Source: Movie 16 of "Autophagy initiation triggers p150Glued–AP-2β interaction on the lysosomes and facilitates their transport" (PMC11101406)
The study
The authors work with cultured rat neurons, HEK293T cells and Rat2 rat fibroblasts. They inhibit the kinase complex mTORC1, mainly with rapamycin, and ask whether and how this alters the association of p150Glued with AP-2β, and whether microtubules and their plus-end proteins are involved.

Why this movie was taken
It belongs to a set of live recordings that check microtubule dynamics under the drug treatments used. A Rat2 fibroblast expresses EB3-GFP (green), which highlights the dynamic plus ends of microtubules. The label in the frame reads "rapamycin"; the paper's standard treatment is 100 nM for 2 h before the experiment. Single panel; the companion movie of the pair is presumably the untreated (vehicle) control. No clock is printed, and the frame interval and the length of the scale bar are not given in the text available. The file has 600 frames.

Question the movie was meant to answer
How do EB3-GFP-labelled microtubule plus ends behave in a cell treated with rapamycin?

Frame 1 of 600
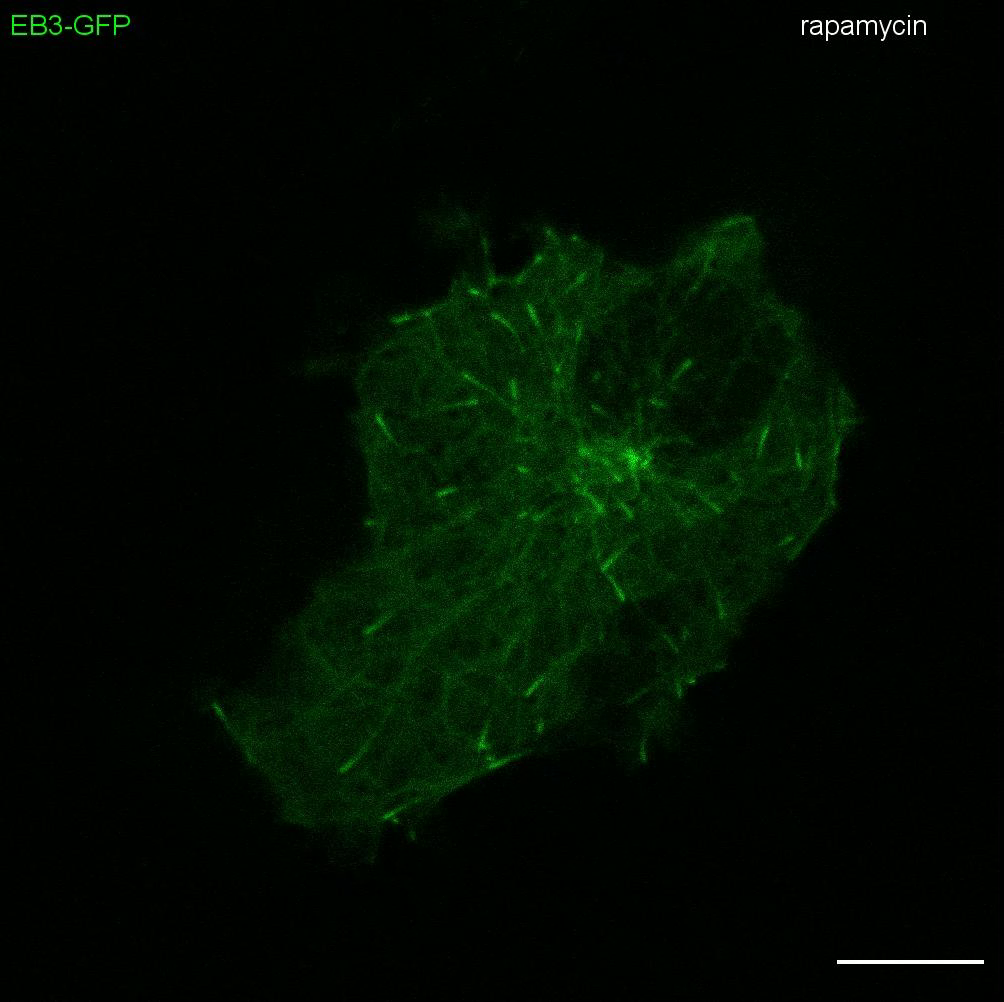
This fibroblast keeps its microtubules in constant turnover: each polymer grows by adding GTP-tubulin at its plus end, then can switch to shrinkage and be rescued or replaced. EB3 recognises the transient nucleotide state of freshly added tubulin, so EB3-GFP forms a comet only on a growing end and is lost when growth stops. End-binding proteins also recruit partners, including CLIP-170 and, through its CAP-Gly domain, p150Glued, which is why plus-end behaviour matters here. Rapamycin, bound to FKBP12, inhibits mTORC1, and the recording tests whether growth persists under that treatment.

In this treated cell, many plus ends carry EB3 caps, with short comets scattered from the cell centre to the margin. Many radiate from a bright focus beside the dark oval that is probably the nucleus, so this focus is likely the centrosome, the main nucleating site. Several comets are brighter at the outer end and taper inward, as expected for outward growth, and some lie along the cell edge, where microtubules probably bend. Fainter EB3 along the filaments suggests weak lattice binding, common when EB3 is overexpressed. The array therefore looks intact and polymerising, but one frame cannot give growth speed or duration, nor, without the control, a rapamycin effect.

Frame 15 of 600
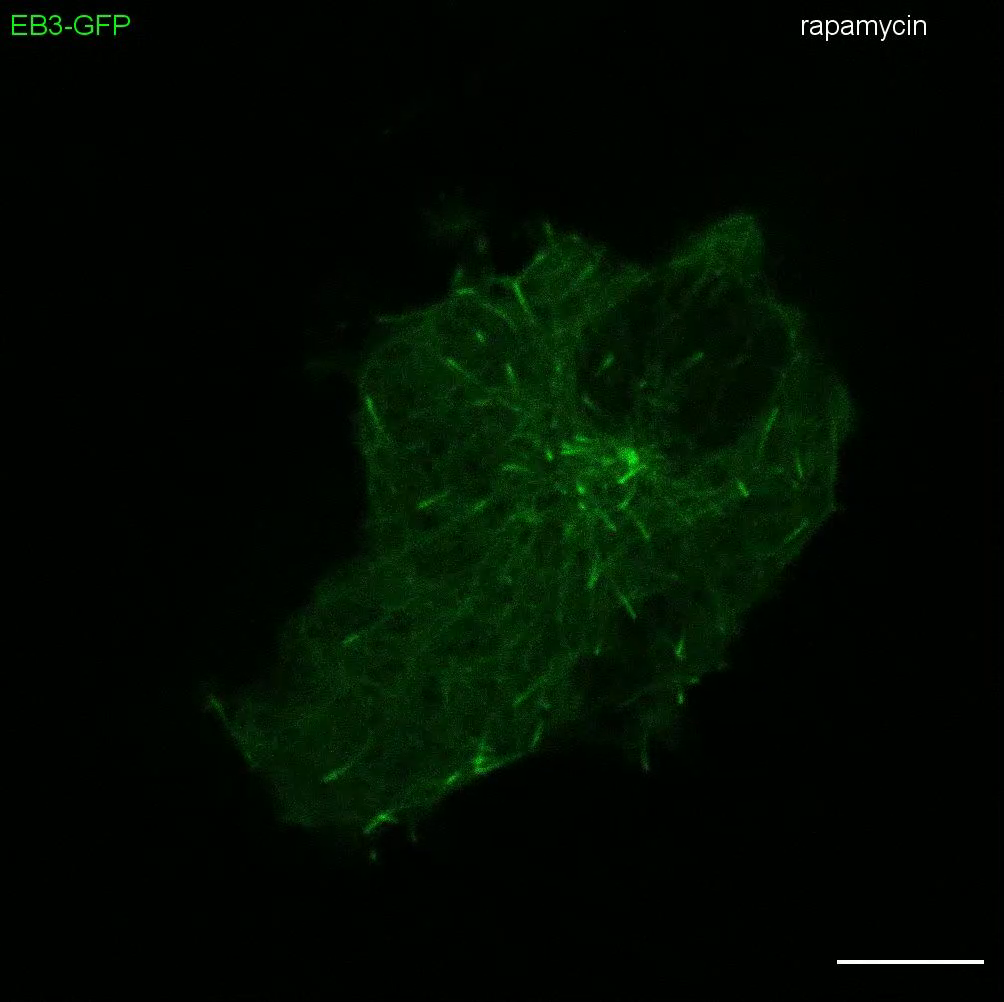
The treated fibroblast is still extending its microtubules, so mTORC1 inhibition has not frozen plus-end growth here. Across the interval, EB3 comets advance by roughly their own length, mostly away from the bright focus, while the cell outline hardly moves; this is polymer growth, not cell drift. Each comet advances because EB3 binds the newly added tubulin and leaves the older lattice as GTP hydrolysis proceeds.

New comets appear around the focus and one heads outward from it, supporting its identity as the centrosome, though rescued older microtubules could contribute. Other plus ends cross the dark oval, probably above or below the nucleus. At the upper margin one end reaches the edge, and another runs along the left border, as if guided by the cortex. A comet below the nucleus and one at the upper-left edge fade, consistent with pausing or catastrophe, or with leaving the focal plane. Growth speed remains uncalibrated, and the control is still needed to detect a subtler rapamycin effect.

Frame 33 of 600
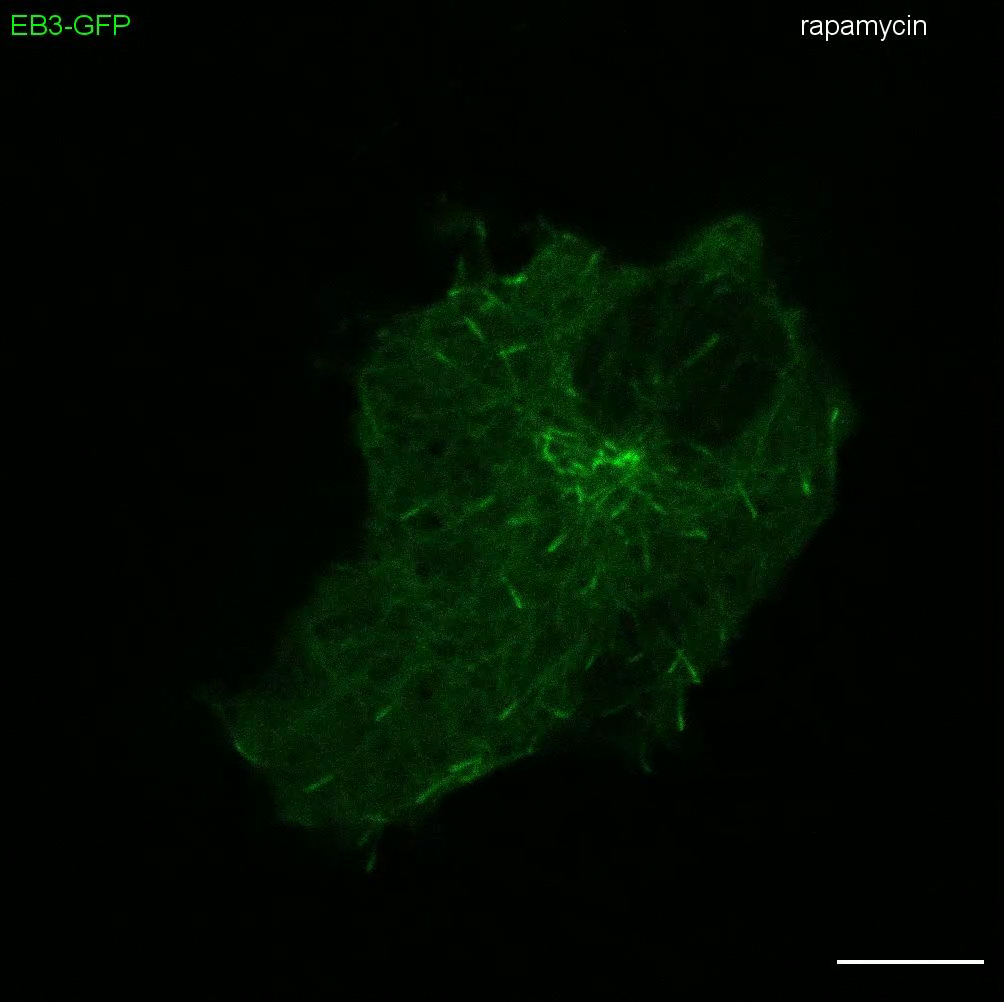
The treated fibroblast keeps adding tubulin at its plus ends, and the new information is how those ends steer. Comets to either side of the centrosome continue outward at a fairly even pace. Along the right flank of the nucleus, an end that had been growing up toward the far pole of the nucleus loses its cap and leaves only a faint filament, while a neighbour heading for the lower right margin lengthens, so growth and its loss coexist.

Near the lower margin, one bright spot resolves into two ends diverging as a V, probably two microtubules sharing a path and then separating; branching nucleation is possible but unproven. In the upper left lobe, a comet seems to hook sharply sideways, either deflected by an obstacle or crossed by a second end. Beside the centrosome, short comets become a curved tangle, suggesting growing polymers bent by crowding or motor forces; some may start at the Golgi, which is not labelled here.

Along the lower left border, an end follows the curved edge, supporting cortical guidance. Rapamycin's contribution to any of this remains untested without the control.

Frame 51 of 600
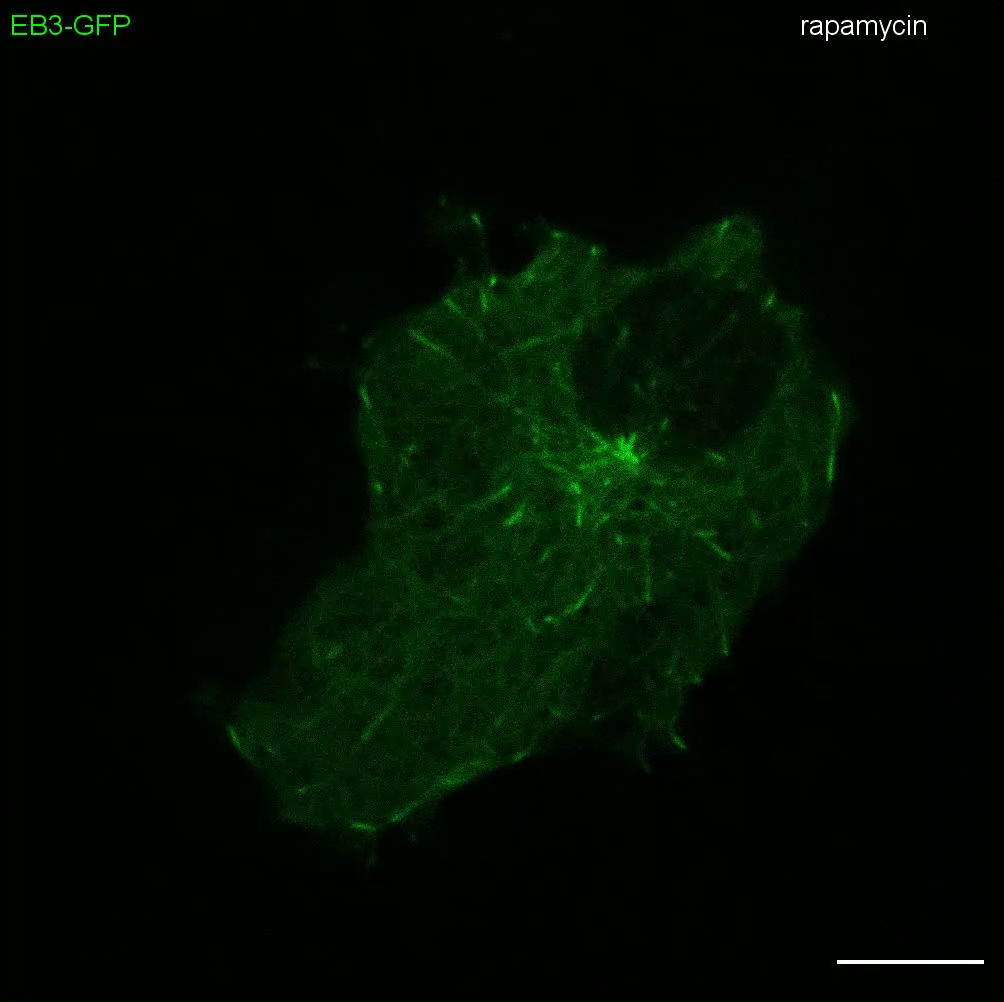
The fibroblast's centrosomal region is still sending out growing microtubules, and the turnover there is clearer. The curved tangle beside the focus breaks up as its ends disperse, leaving a compact star of short, mostly outward-pointing EB3 comets. So the tangle was a transient crowd of growing ends, not a stable bent structure. The star strengthens the case for a nucleating centrosome, though Golgi-derived growth remains possible.

One end to the right of and below the centrosome advances steadily outward, while another below it follows a curved path, probably guided by existing microtubules or deflected by obstacles. The "hook" in the upper left lobe now looks like two crossing microtubules: one end moves on toward the margin, while a faint streak stretches toward the nucleus.

Along the right border, two ends grow in opposite directions, one up and one down the edge, each advancing about a comet length at an ordinary pace. The cortex therefore probably steers ends either way along the margin instead of simply stopping them. Meanwhile, a comet near the lower left tip fades, consistent with catastrophe, pausing or loss of focus.

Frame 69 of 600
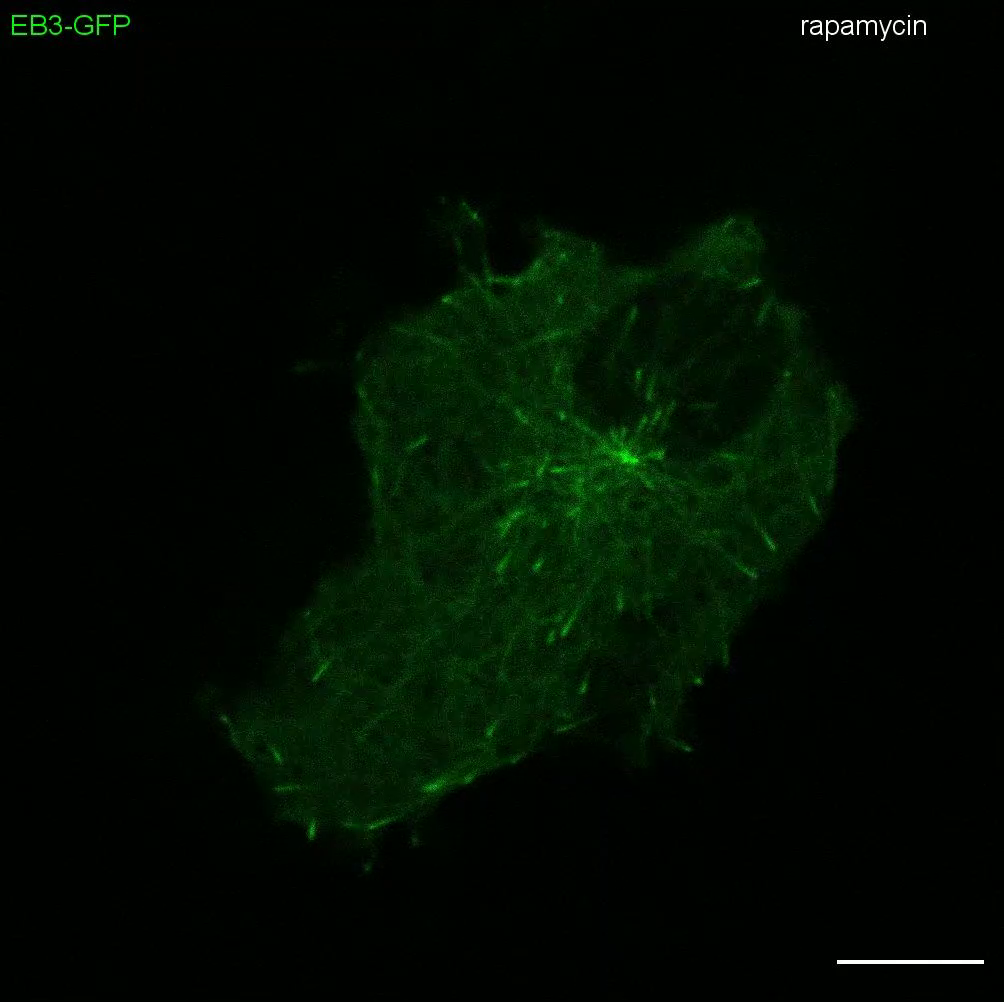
The fibroblast's centrosome is releasing a fresh round of growing plus ends, now toward the nucleus as well as into the cytoplasm. The broad star tightens to a compact core with separate EB3 comets around it. Several short comets leave its nuclear side one after another and move outward across the edge of the nucleus, so these microtubules probably pass above or below it. This sequential departure is the best evidence so far for repeated centrosomal nucleation, although regrowth of shortened microtubules would look similar.

To the right of and below the centrosome, two ends advance steadily toward the margin, and new comets reach the lower left tip. Growth ends elsewhere: EB3 fades from the right border and from the long comet in the upper left lobe. Because other comets stay bright, photobleaching alone cannot explain these losses; pausing or catastrophe at the periphery is likelier, though focus could contribute. Growth and turnover thus continue under rapamycin, but their rates still need the control.

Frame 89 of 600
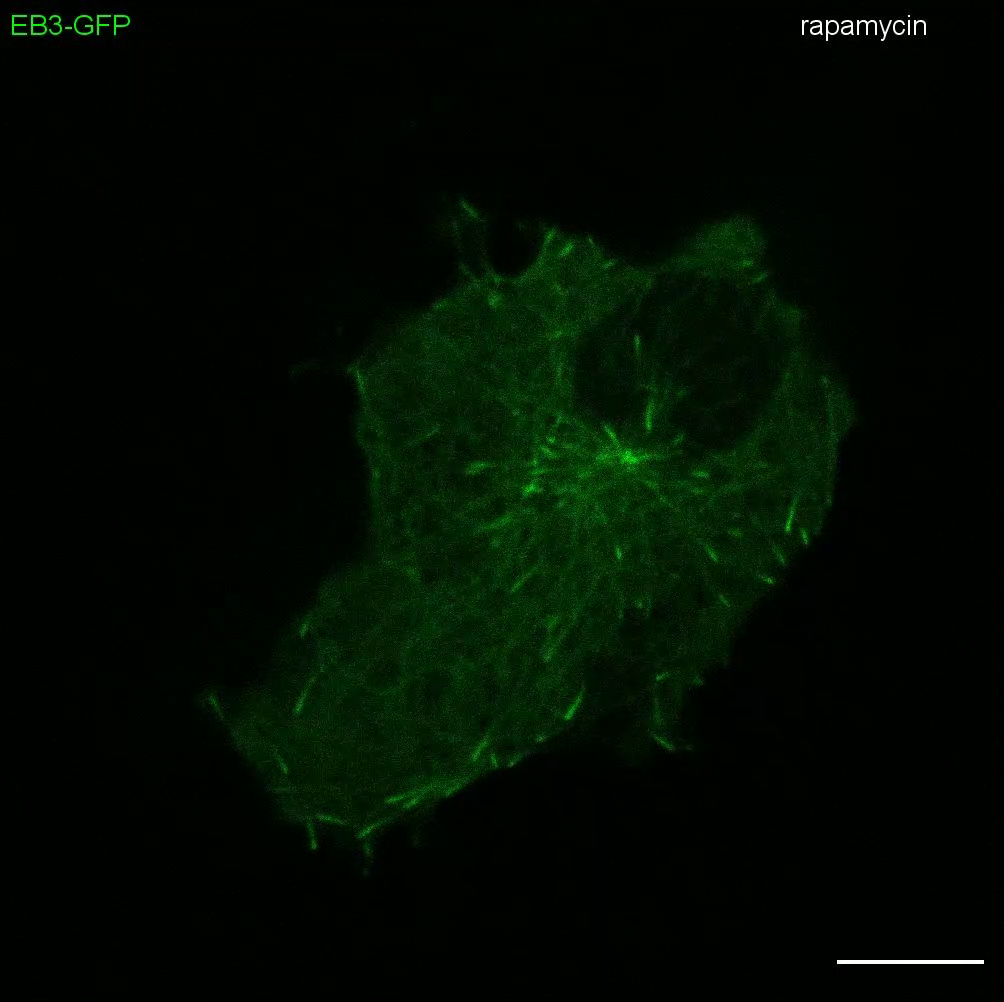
The fibroblast is now delivering growing plus ends to its periphery while the centrosome keeps seeding the array. Where EB3 had faded near the right border, two comets appear and travel alongside the edge rather than straight into it. The loss there was therefore local turnover, with growth resuming on new or rescued microtubules, probably steered by the cortex. The two ends that had been advancing below the centrosome's right side now gain little ground near the margin, consistent with the edge resisting elongation, though ends replacing one another could look similar.

Several comets collect at the upper margin beside the notch, and EB3 streaks along the lower border overlap as ends follow a common edge path. Around the centrosome, the nuclear-side burst thins, while short comets appear in an arc on its far left side. Those could be a centrosomal cohort, rescued microtubules or Golgi-derived growth. Growth and replacement persist under rapamycin.

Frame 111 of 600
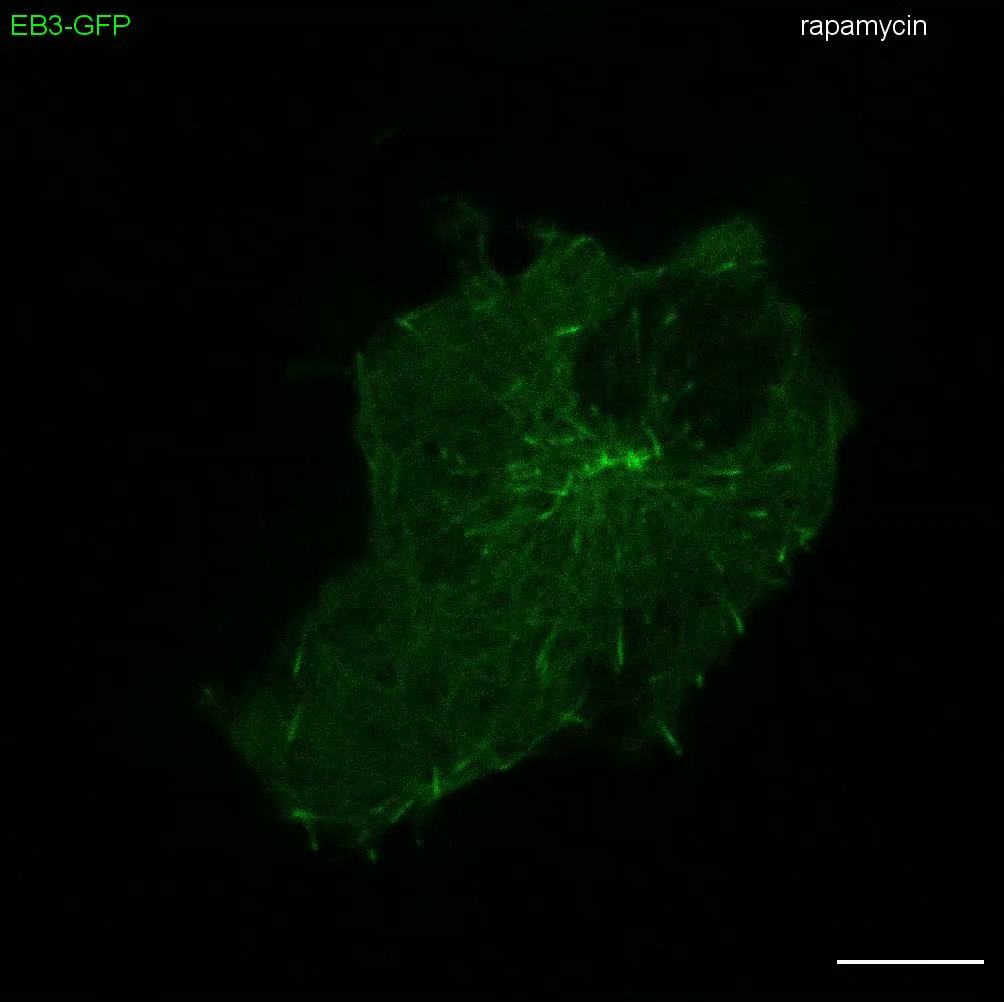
The fibroblast keeps a busy centrosomal growth zone, but not every plus end there grows outward. The bright core extends into a short curved line toward the arc of comets beside it, then breaks into two adjacent foci. Several ends following a shared path could produce this; separated centrioles are possible, but no centriole marker is present.

On the nucleus, one EB3 comet moves away from the centrosome while another creeps toward it, bright end first. The latter is probably a non-centrosomal or curved microtubule, so the earlier reading of a one-way nuclear-side burst needs qualifying: some of those ends may not have come from the centrosome.

At the right border, the two edge-travelling ends converge, cross into a bright knot and then dim, consistent with pausing or catastrophe. One end reaches the upper-left margin, and two follow each other along the lower-left edge, supporting cortical guidance. Several comets beside the notch disappear. Growth and loss still coexist under rapamycin.

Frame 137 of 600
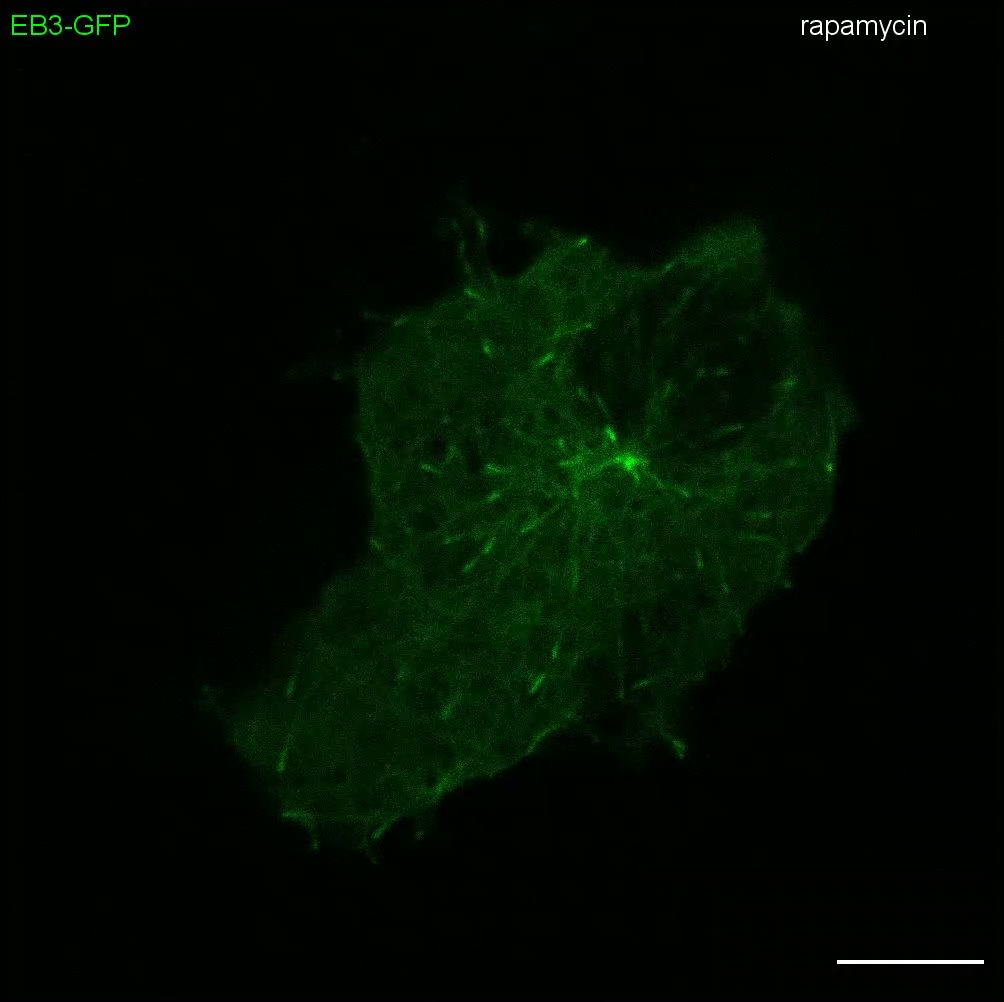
The fibroblast's centrosomal crowd is dispersing into the cytoplasm. The arc of EB3 comets beside it spreads outward, leaving several directed toward the lower left cytoplasm, while the curved core contracts to one compact focus. The paired foci noted earlier were therefore more likely transiently crowded plus ends than separated centrioles. Short comets again leave along the nuclear edge, with a bright one following another, so the focus keeps producing growing ends, though regrowth from shortened polymers remains possible.

Growth is not uniform. The two ends following the lower left border advance with their spacing nearly unchanged, whereas the end below the centrosome slows and loses its bright cap while a faint filament remains behind it. That favours slowing or pausing over immediate catastrophe. Beside the upper notch, EB3 streaks return to the thin protrusion, which held capped ends earlier and had dimmed by frame 111; microtubules therefore probably enter it repeatedly. Several comets at the lower right margin fade.

